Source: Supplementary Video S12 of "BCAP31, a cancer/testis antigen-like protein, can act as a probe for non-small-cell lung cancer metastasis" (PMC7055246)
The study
The authors lower or raise BCAP31, an endoplasmic reticulum membrane protein, in three cultured human lung cancer cell lines (A549, PLA-801D, GLC-82) and compare cell behaviour with matched controls.

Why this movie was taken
It is one of 23 recordings, one per cell line and condition. By the supplement's list order, S12 is group PS: PLA-801D cells transiently transfected with BCAP31 siRNA using Lipofectamine 3000 (lower BCAP31); its control, PN, is a separate video. Live, unlabelled cells were imaged by digital holographic microscopy (HoloMonitor M4, 635 nm laser). It is a single panel in tilted 3D view; grey level and relief report optical thickness, from 0.2 (black) to 13 µm (white). Lateral scale bar 200 µm. The methods state imaging every 15 min for 96 h; no clock is printed, and the interval and span of this file are uncertain.

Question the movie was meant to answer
How do cells with lowered BCAP31 behave over time, in movement, area and optical thickness?

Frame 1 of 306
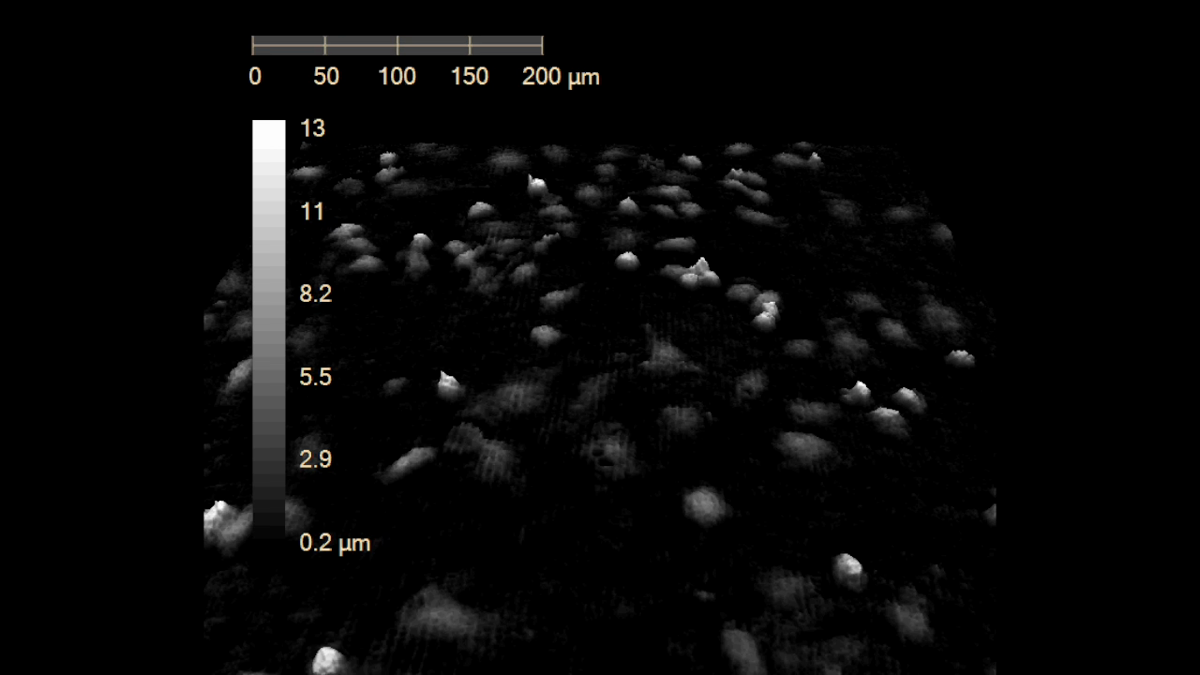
These human lung cancer cells sit as a sparse, mostly unmerged population on the dish, some gripping it and spread flat, others drawn up into domes. A spreading cell pushes actin-rich lamellae outward, anchors them through integrin adhesions and pulls with myosin, so adhesion and contractility together set its area, height and crawling. The flat cells here are only a few micrometres thick by the scale, and one near the centre is drawn into a triangle with pointed corners, as expected of a cell under tension between adhesions. Another flat cell has small low-thickness pits, possibly vacuoles or a phase-reconstruction error. The bright, compact cells, single or in small clusters, reach the upper part of the scale; they could be in mitosis, poorly attached or dying, and one frame cannot separate these.

BCAP31 helps membrane proteins fold, leave or be degraded at the endoplasmic reticulum, and caspase-8 can cleave it during apoptosis. Its loss could therefore alter adhesion receptors, survival or growth. Transient siRNA stops resupply, but existing protein must decay and knockdown later fades, and the lipid reagent may itself stress cells. BCAP31 is not visible here, and without the PN control nothing yet can be attributed to its loss. There is ample free surface for migration and division.

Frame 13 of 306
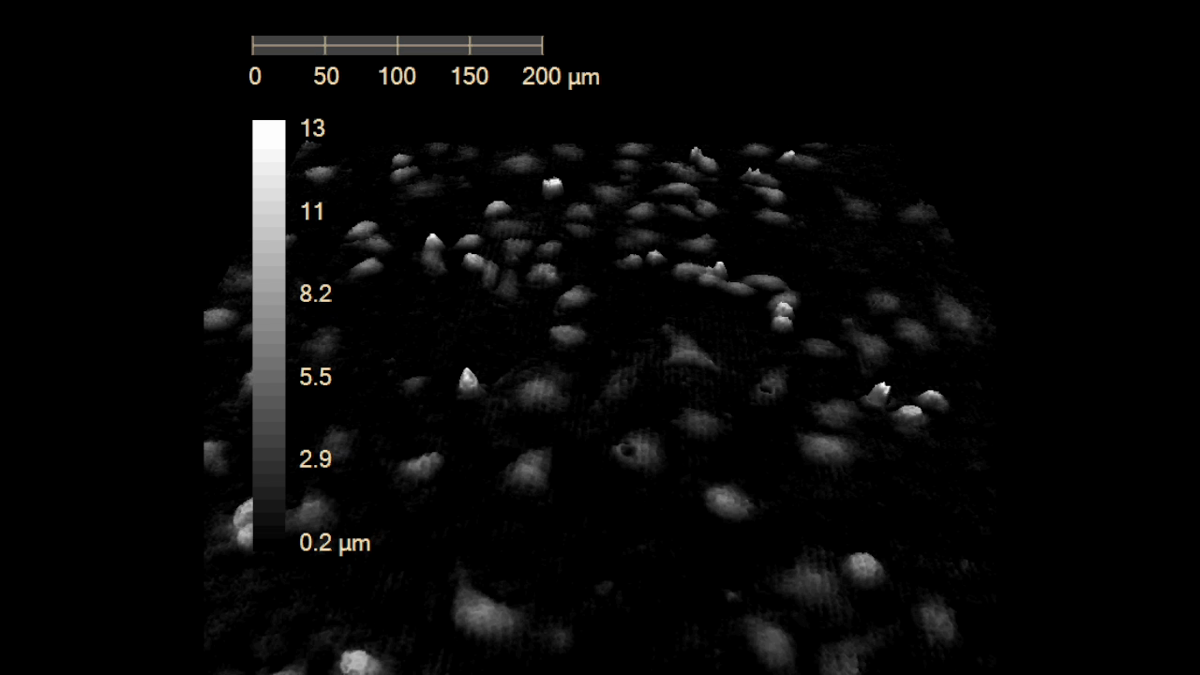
The cells are remodelling in place more than travelling: once the shared sideways shift of the field (probably stage drift) is discounted, most keep their neighbours. Left of centre, a flat cell, or two touching cells, with two thin lobes has drawn in to a single smaller, thicker body, and the spindle-shaped cell beside it has shortened. Releasing adhesions while myosin pulls the edge inward would do this, piling the same cytoplasm over less area.

Other cells go the opposite way. Two domed cells nearest the viewer have lost height, suggesting they are spreading. In the upper centre, a compact bright cell has been replaced by two smaller bodies on either side of its place. This is probably a mitotic cell that divided, though a neighbour moving in is possible. The triangular cell holds its shape, so its anchors persist. The pit in the flat central cell has become a distinct rimmed hollow, which slightly favours a vacuole over phase error. None of this can yet be attributed to BCAP31 loss.

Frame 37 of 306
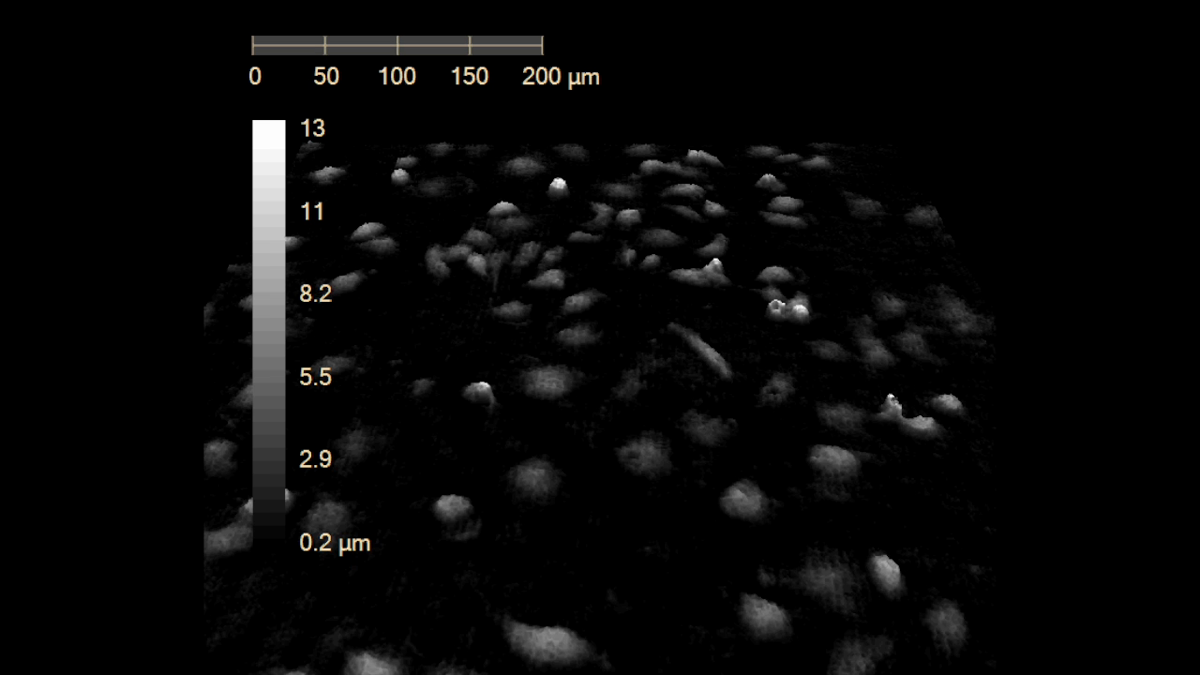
Several cells are now polarising and crawling, so "remodelling in place" no longer describes the whole population. The triangular cell has lost its wide base and become a narrow, thicker spindle that holds its shape afterwards; it probably released some adhesions while myosin drew the sides in. The large cell nearest the viewer has shortened its trailing point and moved on, further than the shared drift. Left of centre, a cell extends a thin flap, loses most of it, then shows it again while its body advances that way and compacts, as expected of a leading lamella being tested and re-formed.

The sharply peaked cell left of centre sinks into a lower dome with a short tail, favouring reattachment over death. The upper-centre bright cell stays thick throughout, perhaps poorly attached. The central cell's hollow shrinks to a shallow pit but keeps its place in the cell from image to image, which favours a real low-density structure such as a vacuole over a random phase error. Each image is held for six frames, so this interval holds only four changes and apparent jumps do not give speeds.

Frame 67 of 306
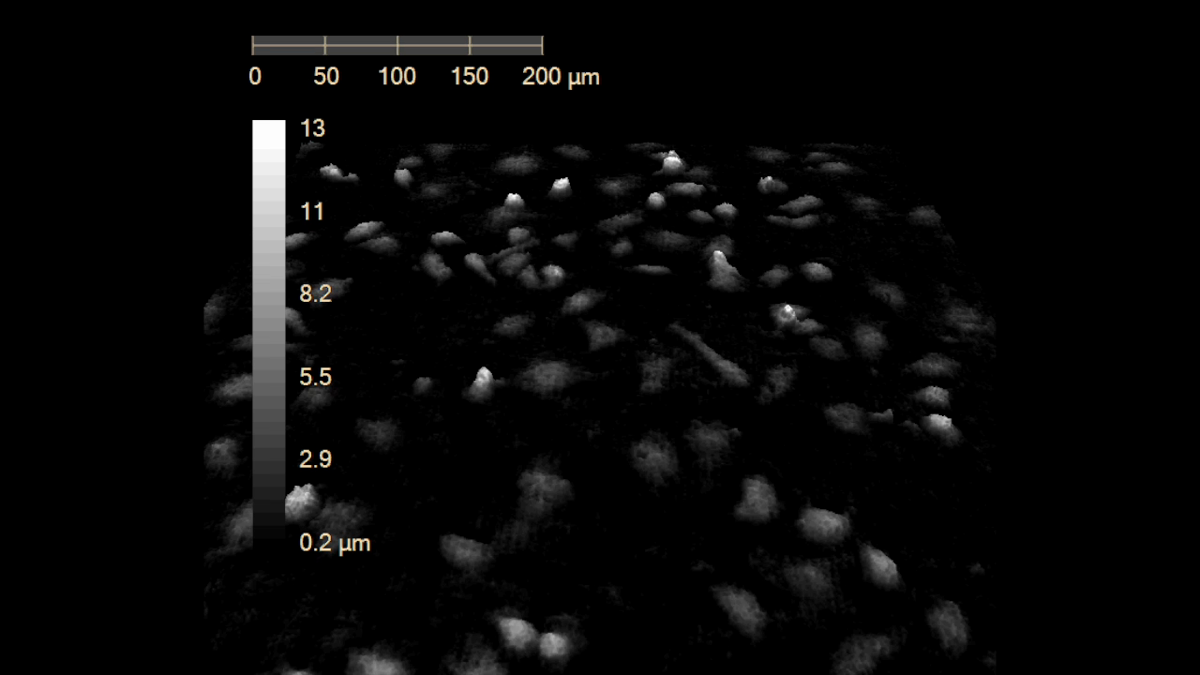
The large crawling cell nearest the viewer stops and divides, the clearest division so far. First a tapered, flat body, it draws in to a tall, near-spherical one: peak thickness rises from about 7 to 12 µm while its outline loses about 40% of its area and its summed thickness hardly changes, so the same material is piled higher. It stays round for two successive images, then splits into two similar bodies that move apart while still thick. In other animal cells, mitotic rounding combines reduced adhesion, cortical actomyosin tension and internal pressure (PMC4148660), making room for the spindle; an actomyosin ring then pinches the cell. The daughters have not yet respread. So at least this cell can complete division in the knockdown dish, though its own BCAP31 level is unknown.

Other cells keep crawling. A dome right of centre flattens, then shifts toward the viewer and thickens again, as if a lamella spread before the rear let go. The spindle cell holds its long axis, so its end anchors probably persist.

The peaked cell left of centre is tall again, which weakens my reattachment reading. The pit in the flat central cell persists in the same place, further favouring a vacuole.

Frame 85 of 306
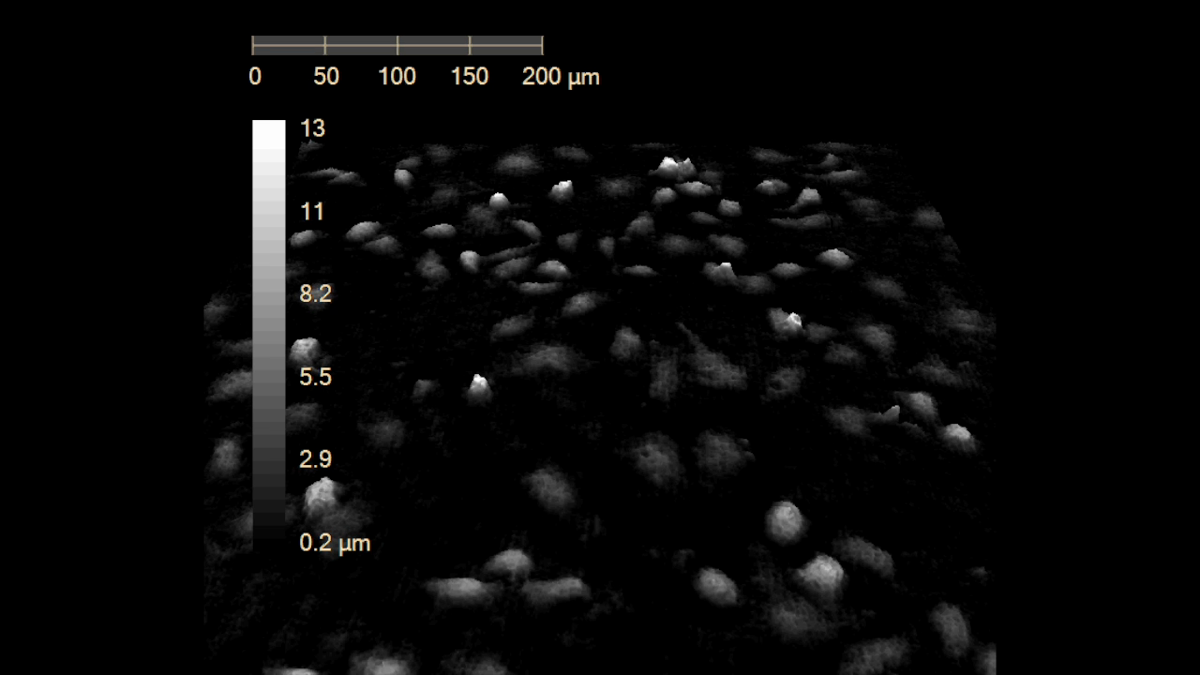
The two daughters of the cell nearest the viewer have moved further apart and respread, sinking from thick bodies into lower, elongated ones as a neighbour crawls in beside them. This is the expected exit from mitosis, with integrin adhesions and lamellae rebuilt as cortical tension falls, so this division ends in two attached, motile cells.

A cell to their right draws a lumpy outline into a crescent, shifts roughly toward its convex side, then rounds into a thick dome. The crescent suggests a broad actin-driven front with myosin pulling in the rear, as in keratocytes; the rounding could be mitotic entry or simple retraction, and only a later split would decide.

The spindle cell widens at its near end into a thin triangle with a narrow tail. Its earlier narrowing was therefore reversible, and it has probably rebuilt a lamella there. Nearby, a flat cell loses its faint skirt and compacts. The peaked cell left of centre stays tall and nearly immobile, keeping poor attachment or dying possible.

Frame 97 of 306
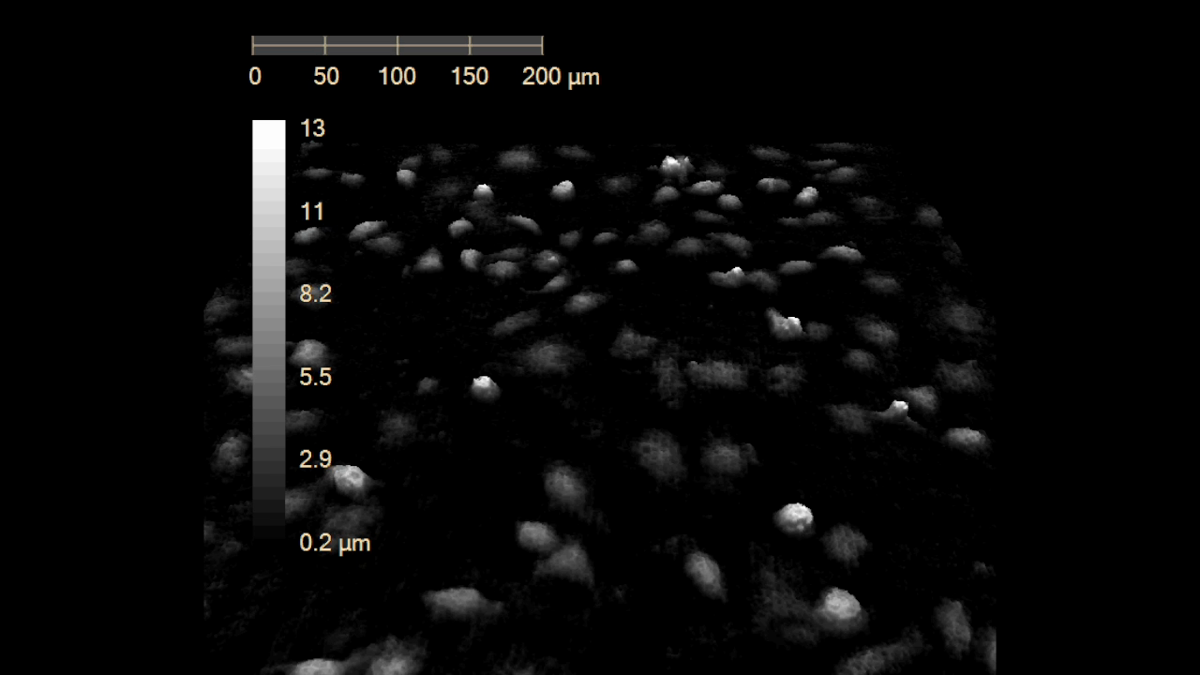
The thin triangular cell, formerly the spindle, pulls in its long tail. The tail shrinks to a short stub and then to a small thick knob on a blunt, nearly rectangular body. This is the expected rear release of a crawling cell: adhesions at the tip let go and myosin draws the tail's membrane and cytoplasm into the body. It revises my view that the end anchors persist, at least at this end. The flat cell beside it spreads a pointed lobe toward its neighbours.

Nearer the viewer, a thick dome to the right of the recent division becomes smaller in outline and brighter, so its material is piled higher. That fits mitotic rounding, but it has not split, and detachment would look similar. The daughters and their neighbour rearrange, two moving away from the third, though I cannot track each identity across the crossing.

The peaked cell left of centre again lowers into a rounder dome without travelling, so its height fluctuates and its fate stays open.

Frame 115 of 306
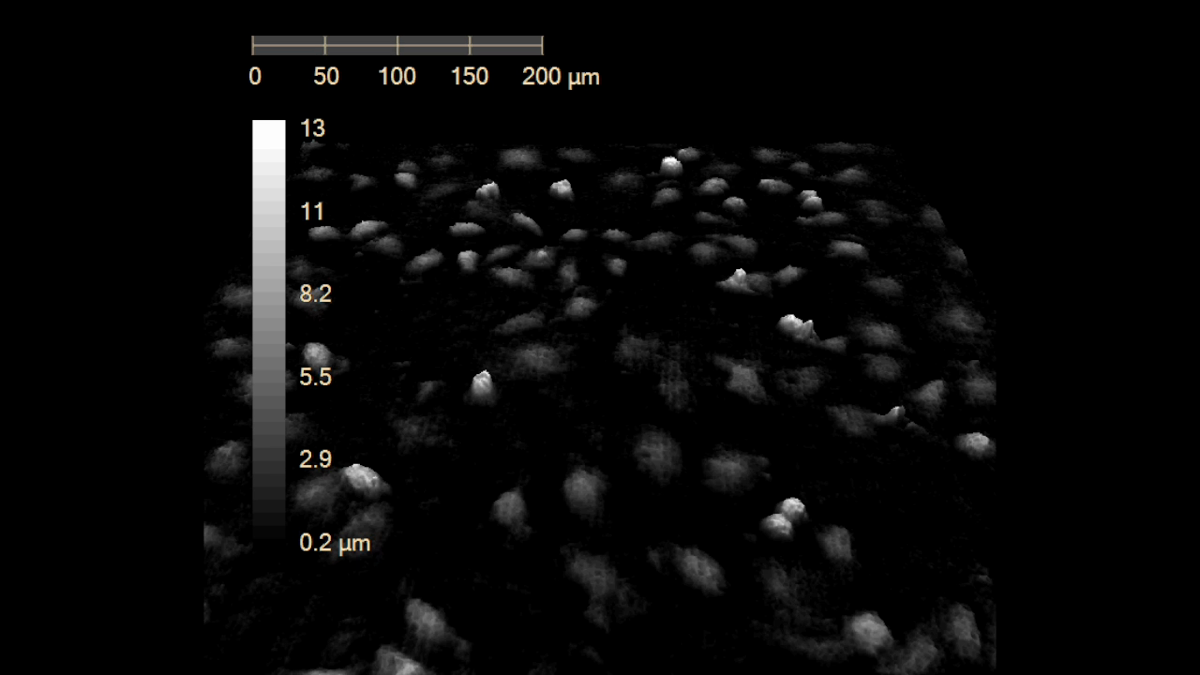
The thick dome to the right of the earlier division now divides, so its rounding was mitotic entry and not detachment. It stays compact and tall, then gains a waist and becomes two similar thick lobes, which end as nearly separate round bodies. That is the sequence expected when an actomyosin ring constricts between separated chromosome sets. The daughters have not yet respread. A second clear division shows that proliferation continues in the knockdown dish, but not whether its rate has changed.

Another thick dome, nearer the viewer, instead lowers and shifts away from a thin sheet beside it without splitting, so thickness alone does not identify mitosis here.

The blunt, formerly spindle-shaped cell absorbs its rear knob, shortens, then draws out pointed corners, probably rebuilding protrusions after tail release. The three cells around the first division separate further, and the nearest one flattens into a broad, thin shape, consistent with renewed spreading. The peaked cell left of centre rises again in place, its fate still open.

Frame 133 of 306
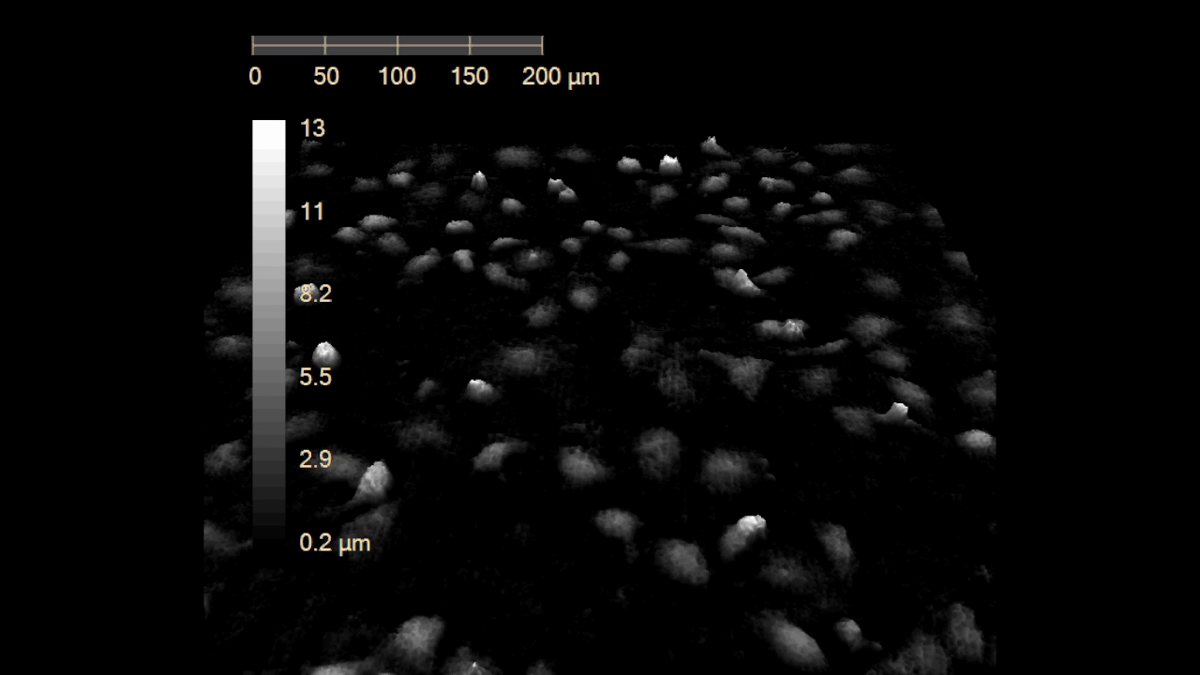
The daughters of the second division stay joined. The two round lobes lose their visible waist and become one elongated, still thick body that persists, then lowers and tapers at one end. Daughters starting to respread while pressed together, still linked by a bridge, would look like this in the tilted view. A regressing furrow, which leaves a binucleate cell, would look similar, and only later separation can tell them apart.

The broad, thin cell beside the first division narrows, thickens and ends as a compact body with a short tail, so its spreading was temporary; myosin probably drew the weakly anchored edge in. Its neighbour to the left bends into a crescent, as if building a new front. The formerly spindle-shaped cell does the reverse, drawing out a long corner and regaining a broad triangle, so its shape cycles.

Nearest the viewer, the thick dome and thin sheet give way to a large elongated body and a small round one. Unequal division, fragmentation or two cells parting all remain possible.

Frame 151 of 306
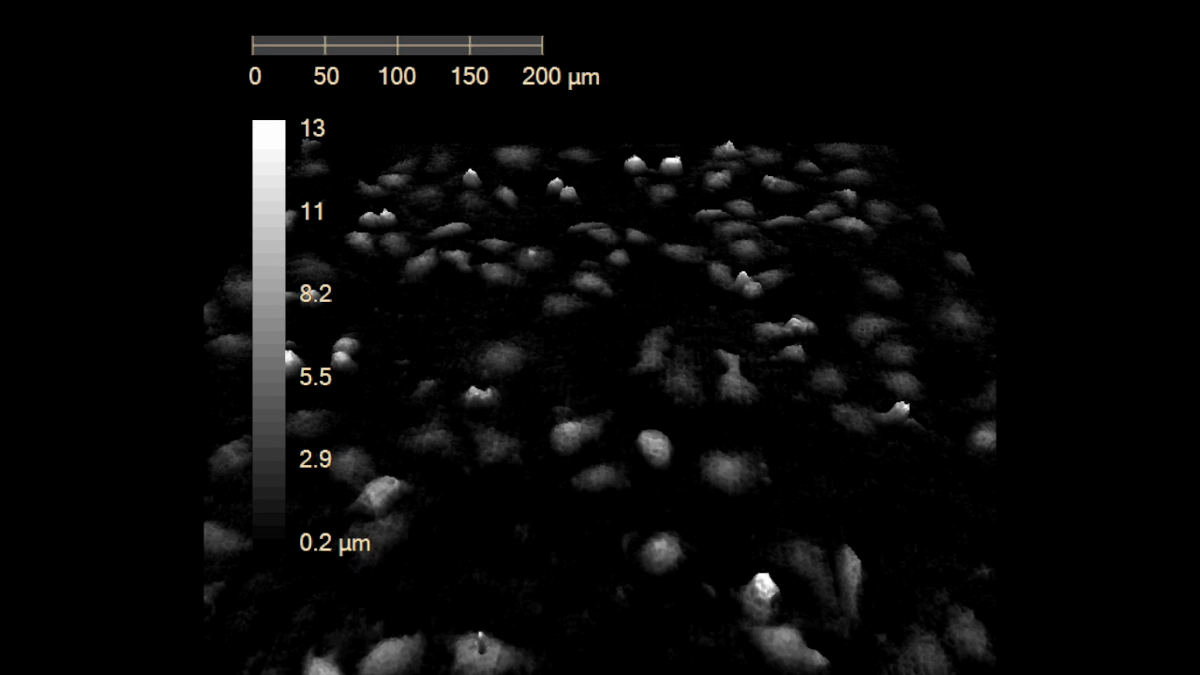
Proliferation goes on while neighbours remodel. Toward the far left, a low cell draws up into a compact, bright dome, then becomes two similar peaks side by side, matching mitotic rounding followed by cleavage. Near the left edge, a tall cell becomes two round bodies that stay in contact but keep their boundary for the rest of the interval, probably daughters. Neither pair has respread, so completed cytokinesis is unproven.

The uncertain second division shows no separation: its thick body moves toward the viewer as one mass with a bright cap. A regressed furrow and daughters still pressed together both remain possible.

A flat central cell with shallow pits holds its area, then abruptly becomes smaller and thicker. This could be mitotic entry or adhesion release with myosin-driven retraction. The formerly spindle-shaped cell narrows into an hourglass as it loses its long corner, and the thin cell behind it shortens and thickens, probably by similar retraction. The peaked cell left of centre lowers, then shows two small peaks, which may be blebbing or division.

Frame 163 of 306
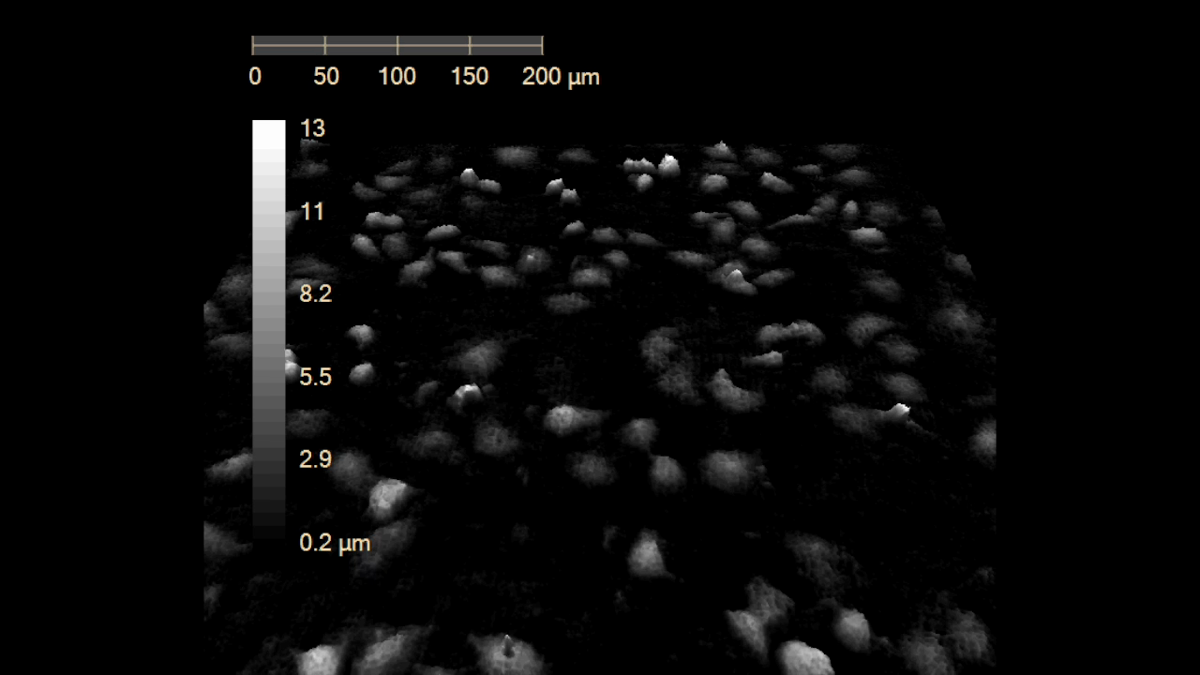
The compact central cell was in mitosis, which settles one of the two readings I left open. It stays oval and grows thicker, then is replaced by two smaller, lower bodies joined by a thin strand. The strand is probably the intercellular bridge left after the actomyosin ring has closed; the bodies' loss of height suggests that cortical tension is already falling and respreading has begun.

The pair near the left edge also parts, leaving two still-thick round bodies with a clear gap, so separation now looks complete. The far-left pair lowers while remaining in contact, consistent with early respreading.

The uncertain second-division cell loses its bright cap and spreads into two joined lobes, still compatible with daughters parting or one binucleate cell. The slender cell beside it shortens into a rounded body, and the hourglass cell retracts its neck into a crescent, both probably by adhesion release and myosin pulling. The peaked cell left of centre lowers, then rises again without splitting, so its two small peaks were more likely surface blebbing than division.

